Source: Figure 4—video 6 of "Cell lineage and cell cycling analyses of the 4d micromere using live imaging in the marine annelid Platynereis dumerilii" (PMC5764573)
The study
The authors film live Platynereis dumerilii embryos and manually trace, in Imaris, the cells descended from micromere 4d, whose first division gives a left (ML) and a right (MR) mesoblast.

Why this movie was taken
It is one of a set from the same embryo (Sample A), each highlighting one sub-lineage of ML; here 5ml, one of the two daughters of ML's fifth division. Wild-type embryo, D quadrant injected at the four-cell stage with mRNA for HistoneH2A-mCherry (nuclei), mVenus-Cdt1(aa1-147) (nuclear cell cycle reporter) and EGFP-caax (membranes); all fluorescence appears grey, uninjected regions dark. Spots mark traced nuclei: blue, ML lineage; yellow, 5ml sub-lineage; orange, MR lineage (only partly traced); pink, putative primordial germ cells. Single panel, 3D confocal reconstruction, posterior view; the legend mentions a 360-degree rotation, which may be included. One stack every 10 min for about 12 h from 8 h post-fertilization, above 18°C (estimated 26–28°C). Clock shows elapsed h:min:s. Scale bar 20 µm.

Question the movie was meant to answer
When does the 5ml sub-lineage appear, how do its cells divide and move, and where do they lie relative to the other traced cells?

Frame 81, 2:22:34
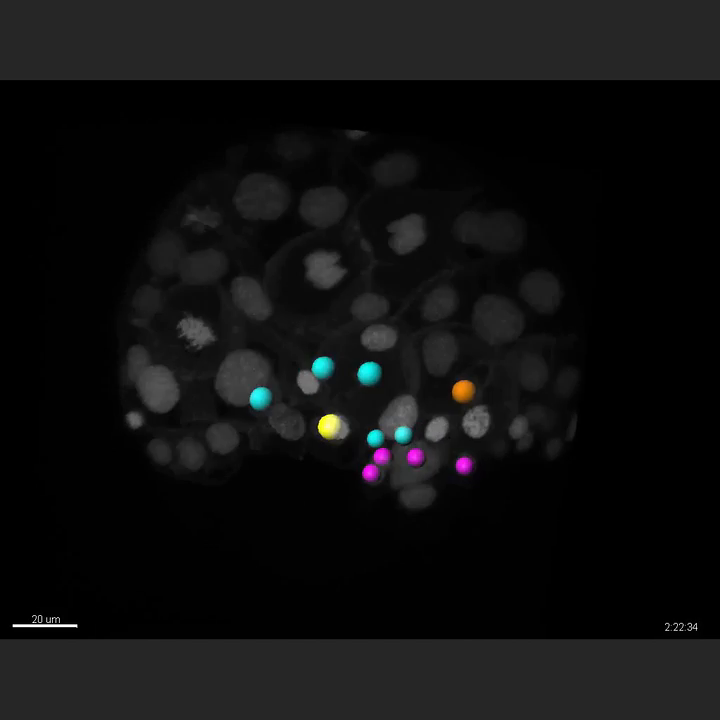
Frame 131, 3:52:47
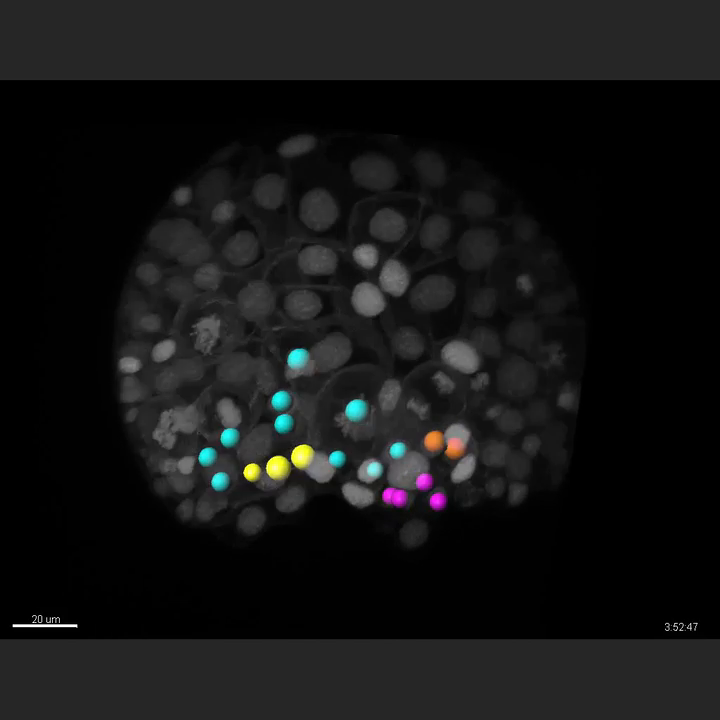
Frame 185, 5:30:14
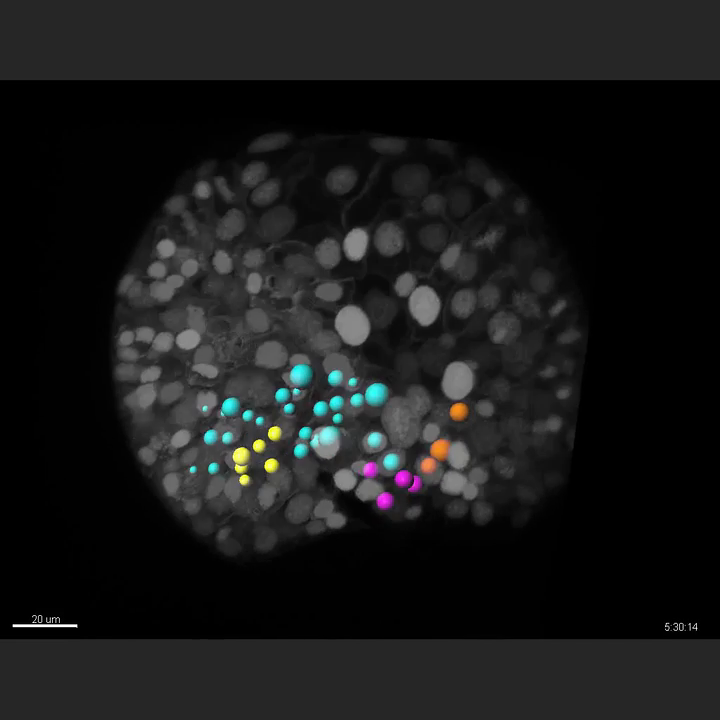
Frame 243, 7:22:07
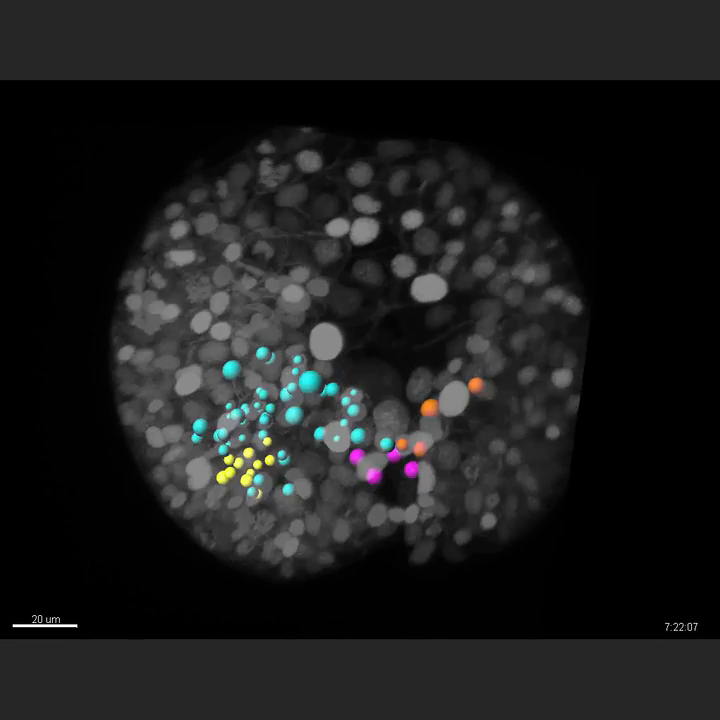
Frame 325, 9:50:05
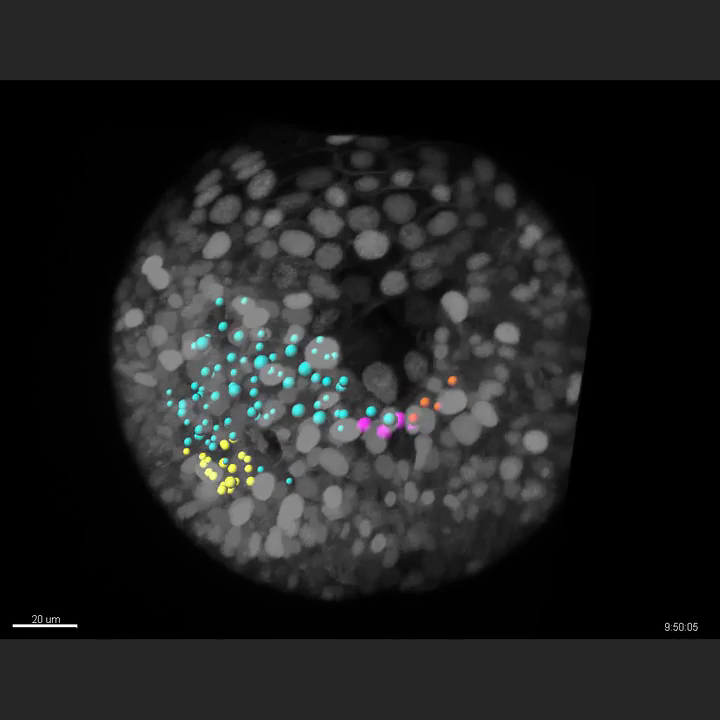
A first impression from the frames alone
Four large-daughter clones (5ml to 8ml), ordered by birth, could prefigure the four larval segments, with 8ML left as a slow posterior reserve. The frames show ML's daughters changing from small (3ml, 4ml) to large (5ml onward). 5ml's clone remains one compact corner of the band at 12:00. Companion tracings cited in the notes place 6ml, 7ml and 8ml in order behind it, with 8ML's few cells beside the germ cells. Established knowledge: the Platynereis larva forms three chaeta-bearing segments plus a cryptic anterior segment. The match of four clones to four segments is my inference. If true, segment number would be set by how many large daughters ML buds before it slows.

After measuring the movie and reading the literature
One founder cell per half-segment: the paper's result
In one fully traced worm embryo, four cells budded in turn on the left side grow into four neighbouring blocks of mesoderm that the authors match to four larval half-segments, while the leftover cell divides slowly beside the germ cells; this is the paper's own result, and whether the number of buds sets the number of segments is untested.

What cannot be shown comes first. The claim that segment number is set by how many large daughters ML buds needs ablation of a daughter, or altered bud number, in a living embryo. No movie opened or figure viewed does this. My attempt to test clone mixing in three dimensions also failed, keeping too few spots and almost none of 6ml.

What is seen: the left mesoblast ML buds daughters one at a time, and in the one fully traced embryo 4 of 4 later daughters (5ml to 8ml) make clones that lie in birth order, 5ml at the far corner and 8ml beside the midline. 8ML makes five cells beside the germ cells by the end. Overlaying the tracings, 83 percent of nearest-neighbour links stay within a clone at frame 285, 66 percent at 397, 86 percent at 439 (107 spots), but only 45 percent edge-on at 489; shuffled labels give about 25 percent. Contacts between non-adjacent clones are 0 to 1.3 percent in frames 285-453 but reach 12 percent edge-on. Clone 6ml is the least distinct in the posterior view. So order is solid; sharp borders are not proven by me. Spot sizes are set by the tracer, so cell size rests on Figure 6.

The match to segments is already the paper's result. It assigns 5ml possibly to the cryptic segment, 6ml to 8ml mostly to segments 1 to 3, and 8ML to the mesodermal posterior growth zone, in text, figures and an animation. It adds chaetal sacs as landmarks and constrictions in another larva, and slow 8ML cycling in three samples. A 2021 review repeats the scheme.

Independent repetition is partial: Samples B and C were traced only for 7ml and 8ML/8MR. Tracing ends before cells differentiate, and the authors do not exclude each clone later feeding two or more segments, as in leech.

On cause, the paper says only that quick exhaustion of the teloblast correlates with few segments. Borders imposed later on an ordered band would look the same here. In Capitella the mesodermal bands come from 3c and 3d, so the idea could hold at most for Platynereis and similar worms (inference).

Verdict: observation confirmed in one embryo; clone-to-segment reading supported and already published; mechanism untested. Low interest as a discovery.

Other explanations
(1) Leech-like spread: each blast cell makes one hemisegment's worth of mesoderm but spread across neighbouring segments. For: the leech precedent cited in the paper, neighbour contact at clone borders, weak 6ml coherence in some views, and the authors' own caveat. Against: few non-adjacent contacts (0-0.013 in frames 285-453, up to 0.122 edge-on) and boundary constrictions near 36 hpf. About 0.3 for later stages, 0.1 at 12:00.
(2) Borders imposed later, for example by ectoderm, on a band that is ordered only because cells stay where they were born. For: the chaetal sacs used as landmarks are ectodermal and nothing was perturbed. Against: nothing direct. It rivals cause, not the map; about 0.5.
(3) Tracing or display artefact. For: manual spots, tracer-set sizes, one embryo, coherence falling to 0.45 edge-on. Against: coherence 0.85-0.86 at favourable angles and partial agreement in two more embryos. Under 0.05 for clone order; higher for exact borders.
(4) A simple small-to-large size switch marks segment founders. Against: the paper describes gradual shrinking of the teloblast, roughly equal 7ml/7ML, and inverted asymmetry at 8ml/8ML. About 0.2.

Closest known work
Nearest: PMC5764573 (opened, the source): same clones, same segments, same slow reserve, and segment number discussed as a correlation. Left as new: only the causal claim, which is untested.
PMC8477482 (opened, passages; 2021 review): repeats the segmental mesoderm, germline and 8ML growth-zone origins and redraws the scheme.
PMC3348064 (opened, passages): germ cells and growth zone are distinct populations; no blast cell to segment map seen.
PMC2949861 (opened, passages): Capitella mesodermal bands come from 3c and 3d, not 4d, so counting 4d buds cannot be a general annelid rule.
PMC3724503 (not opened, abstract only): Crepidula 4d map with teloblastic sublineages.
Fischer and Arendt 2013 and Gline et al. 2011: known only as cited in the source.

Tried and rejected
Spot area as cell size: rejected, near-identical tracer-set values. Fall in coherence from frame 285 to 397 as true mixing: not established, because it returns to 0.86 at frame 439, though it also falls to 0.45 edge-on at 489. 3D reconstruction from the rotation: failed to keep enough spots, especially 6ml, so it does not settle mixing. Detected spot counts as lower bounds: withdrawn, the detector also splits large spots. Companion movies as replicates: rejected, same embryo. The 8ML movie was left out of the pooled mixing test because its frames are not aligned (642 frames; mean difference 10 grey levels at frame 397 against 1.3-2.7 for the others). Literature searches found no later Platynereis ablation or single-clone test, within openly licensed titles and abstracts only.

